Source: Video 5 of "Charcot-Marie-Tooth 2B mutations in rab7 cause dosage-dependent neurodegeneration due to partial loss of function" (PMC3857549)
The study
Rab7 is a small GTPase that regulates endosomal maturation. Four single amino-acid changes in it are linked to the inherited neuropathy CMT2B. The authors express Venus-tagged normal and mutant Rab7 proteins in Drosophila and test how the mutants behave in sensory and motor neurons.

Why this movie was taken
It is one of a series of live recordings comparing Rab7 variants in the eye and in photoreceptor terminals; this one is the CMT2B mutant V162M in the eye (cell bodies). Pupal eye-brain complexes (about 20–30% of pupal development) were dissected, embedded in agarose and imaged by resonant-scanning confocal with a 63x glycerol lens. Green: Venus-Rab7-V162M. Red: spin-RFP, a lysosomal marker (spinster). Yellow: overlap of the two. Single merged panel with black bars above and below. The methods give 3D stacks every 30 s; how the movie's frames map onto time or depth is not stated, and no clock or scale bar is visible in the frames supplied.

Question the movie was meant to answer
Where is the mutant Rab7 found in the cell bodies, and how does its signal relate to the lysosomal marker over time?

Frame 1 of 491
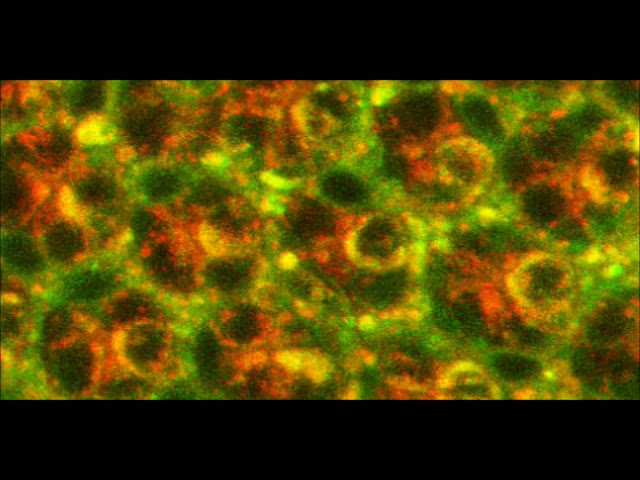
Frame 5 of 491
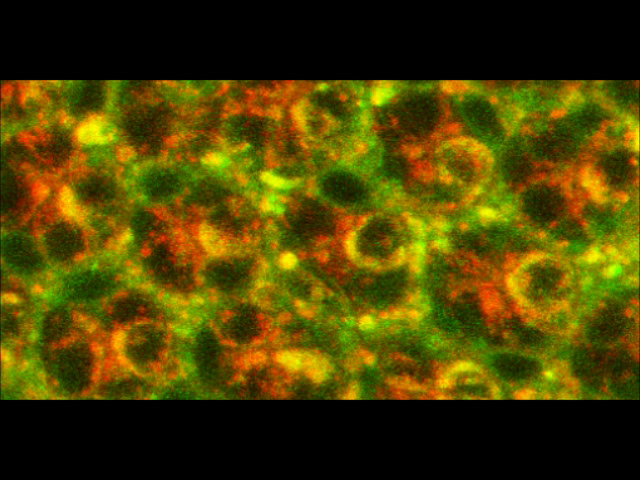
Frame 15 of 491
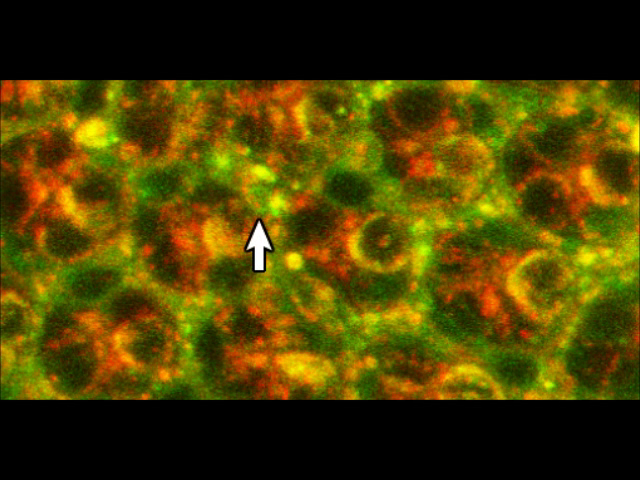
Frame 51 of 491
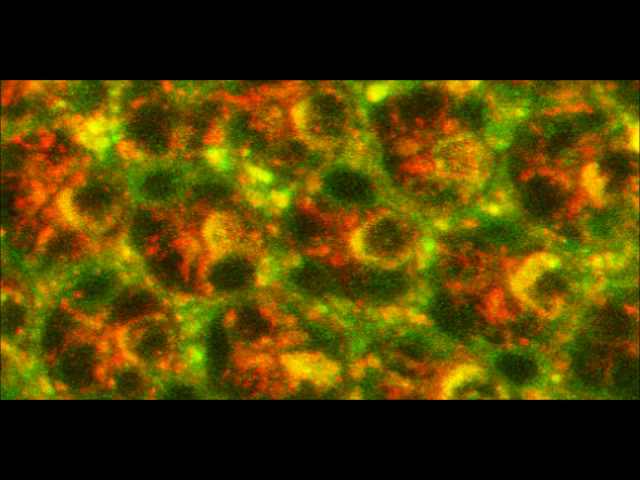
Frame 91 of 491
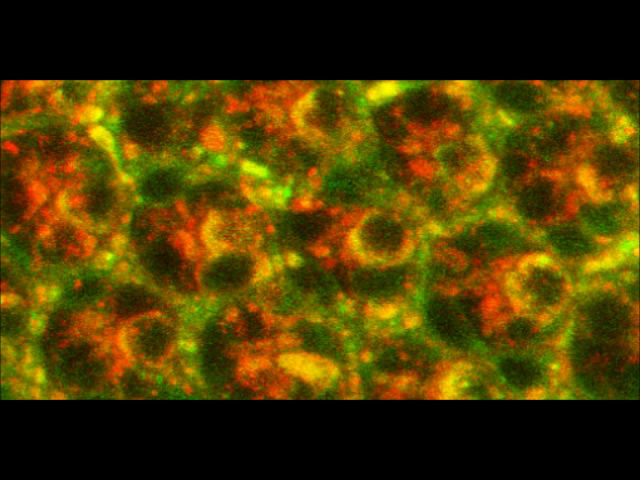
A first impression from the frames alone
One rimmed cell per cluster, always on the same side of the core. Seen: in at least six clusters a single dark oval has a thick Rab7-V162M/Spinster-positive shell. It lies on the same side of the Spinster-rich core in each cluster, while the other ovals around that core stay almost bare. Known: ommatidia repeat and are planar-polarised, so a fixed position usually means a fixed cell type. Inference: one photoreceptor or accessory cell class per ommatidium may have a distinct perinuclear endolysosomal layer, or may express or retain much more tagged Rab7. If CMT2B Rab7 is handled differently by one cell class, averages over the eye would hide it. The notes suggested this; the shared orientation across clusters makes chance crowding unlikely.

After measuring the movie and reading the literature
One brightly labelled cell per ommatidium, same side
In one recording of the developing fly eye, eight neighbouring ommatidia (unit eyes) each show one cell on the right-hand side that is richer in tagged Rab7-V162M and a lysosomal marker than the cells around it; this probably marks a cell type, and a similar patch with another Rab7 variant argues against a disease effect.

What cannot be tested comes first. These files hold no depth stack, no cell-type marker and no cytosolic control, and the live-imaging driver is not named in the passages read. Identity and cause are therefore inference, from one eye.

The ommatidia of the fly retina repeat the same cells in the same order, so a feature recurring at one position usually marks a cell type. The first reader saw one dark oval per cluster wrapped in Rab7-V162M and Spinster signal, always on the same side. After removing repeated frames (101 real time points) and drift, 8 of 10 visible sites have one such cell; the other two have only its bright patch. In 7 of 7 outlined clusters the nucleus lies to the right. Without using the nuclei, green inside 8 outlines peaks at a shared angle (resultant 0.88, p=0.0004), robust to shifting the centres. The peak stays strong through the recording in 6 of 8; A and H are weak and point below the nucleus.

The cell is not sharply separate in brightness. Rings average 100 against 77 in green and 149 against 127 in red, but 9 of 20 bare nuclei reach the dimmest rimmed one in green, partly because their rings touch bright borders. Red alone shows no shared direction (p=0.17). The averaged label is a crescent between nucleus and core, not an even shell, which fits polarised cytoplasm rich in both reporters better than a nuclear-envelope layer.

A V162M-specific effect is unlikely. With Q67L, 4 of 5 outlined clusters show one dominant patch by eye, two beside a dark nucleus; the angle measurement is weak (0.60). N161T in Fig. 5C hints at it. Wild type, K157N and T22N are undecidable.

The best reading is a fixed cell class with more of both reporters, perhaps R7 by position. The main rival is depth: neighbours may have equal crescents at another level. In-focus bare nuclei speak against that but do not exclude it. Expression and retention cannot be separated.

The source paper counts round endosomes and does not report this cell in the passages read; Fig. 5, its only figure of this experiment, shows related patches without comment. Variable rab7-driver expression is known; the ommatidial pattern is what is left. It is real but modest: a likely cell-type difference, not shown to involve the mutation. A stack with Prospero and Senseless staining and a cytosolic fluorophore would settle it.

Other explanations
(1) Depth: other photoreceptors may have equal crescents at another level. For: plane or projection unknown; some rims change from ring to filled disc. Against: many bare nuclei are in focus in the same plane. The needed test, a z-stack, cannot be run. 0.3. It still implies a fixed cell class, but without more Rab7.
(2) V162M-specific handling by one cell class. Against: Q67L patches, by eye in 4 clusters. Wild type gives no answer. 0.08.
(3) Chance crowding or selection by eye. Against: p=0.0004, jitter, persistence. Outlines were drawn unblinded. 0.04.
(4) Red-to-green bleed-through. Against: the red core is poor in green beside the yellow crescent. 0.02.
(5) Nuclear-envelope or ER build-up of overexpressed protein. The uneven crescent fits it less well; no marker. 0.1, overlapping the best explanation.

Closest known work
Nearest opened: PMC3857549 (source), the same recordings; it describes CMT2B Rab7 as mostly diffuse and poorly recruited. Left as new: the one-cell-per-ommatidium pattern at a fixed side, which it does not report in the passages read.
PMC3402473 (opened by keyword): rab7-Gal4 is placed among potentially ubiquitous lines 'with larger expression variability'. Same: uneven rab7-driven expression is known; differs: brain survey, no ommatidial map found; and it is not known that rab7-Gal4 drove the live imaging.
PMC6910688 (opened by keyword): Rab7 and spin-RFP in adult photoreceptors of crumbs mutants; no R7/R8 difference in the passages read.
PMC3914906 (opened by keyword): Bar and Prospero markers that could identify the cell; no Rab7. 
PMC4320506 (opened by keyword): live pupal retina; no Rab7. 
Not opened: PMC9751288, PMC3160325, PMC8016483. Searches covered titles and abstracts only and returned no such report.

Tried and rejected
Ring brightness alone does not separate the cells: 9 of 20 bare nuclei reach the dimmest rimmed one in green, and ranges overlap in every time block. Crescent angle around each nucleus: -92 to -180 degrees, one at +170, with low resultants (0.22-0.64), contaminated by borders. Red alone as a pointer: p=0.17. A and H: weak peaks, off the nucleus. Q67L angles: resultant 0.60; cluster d peaks at 67 degrees and e is cut by the frame edge. Bleed-through, bleaching and repeated frames do not explain a fixed-side pattern.

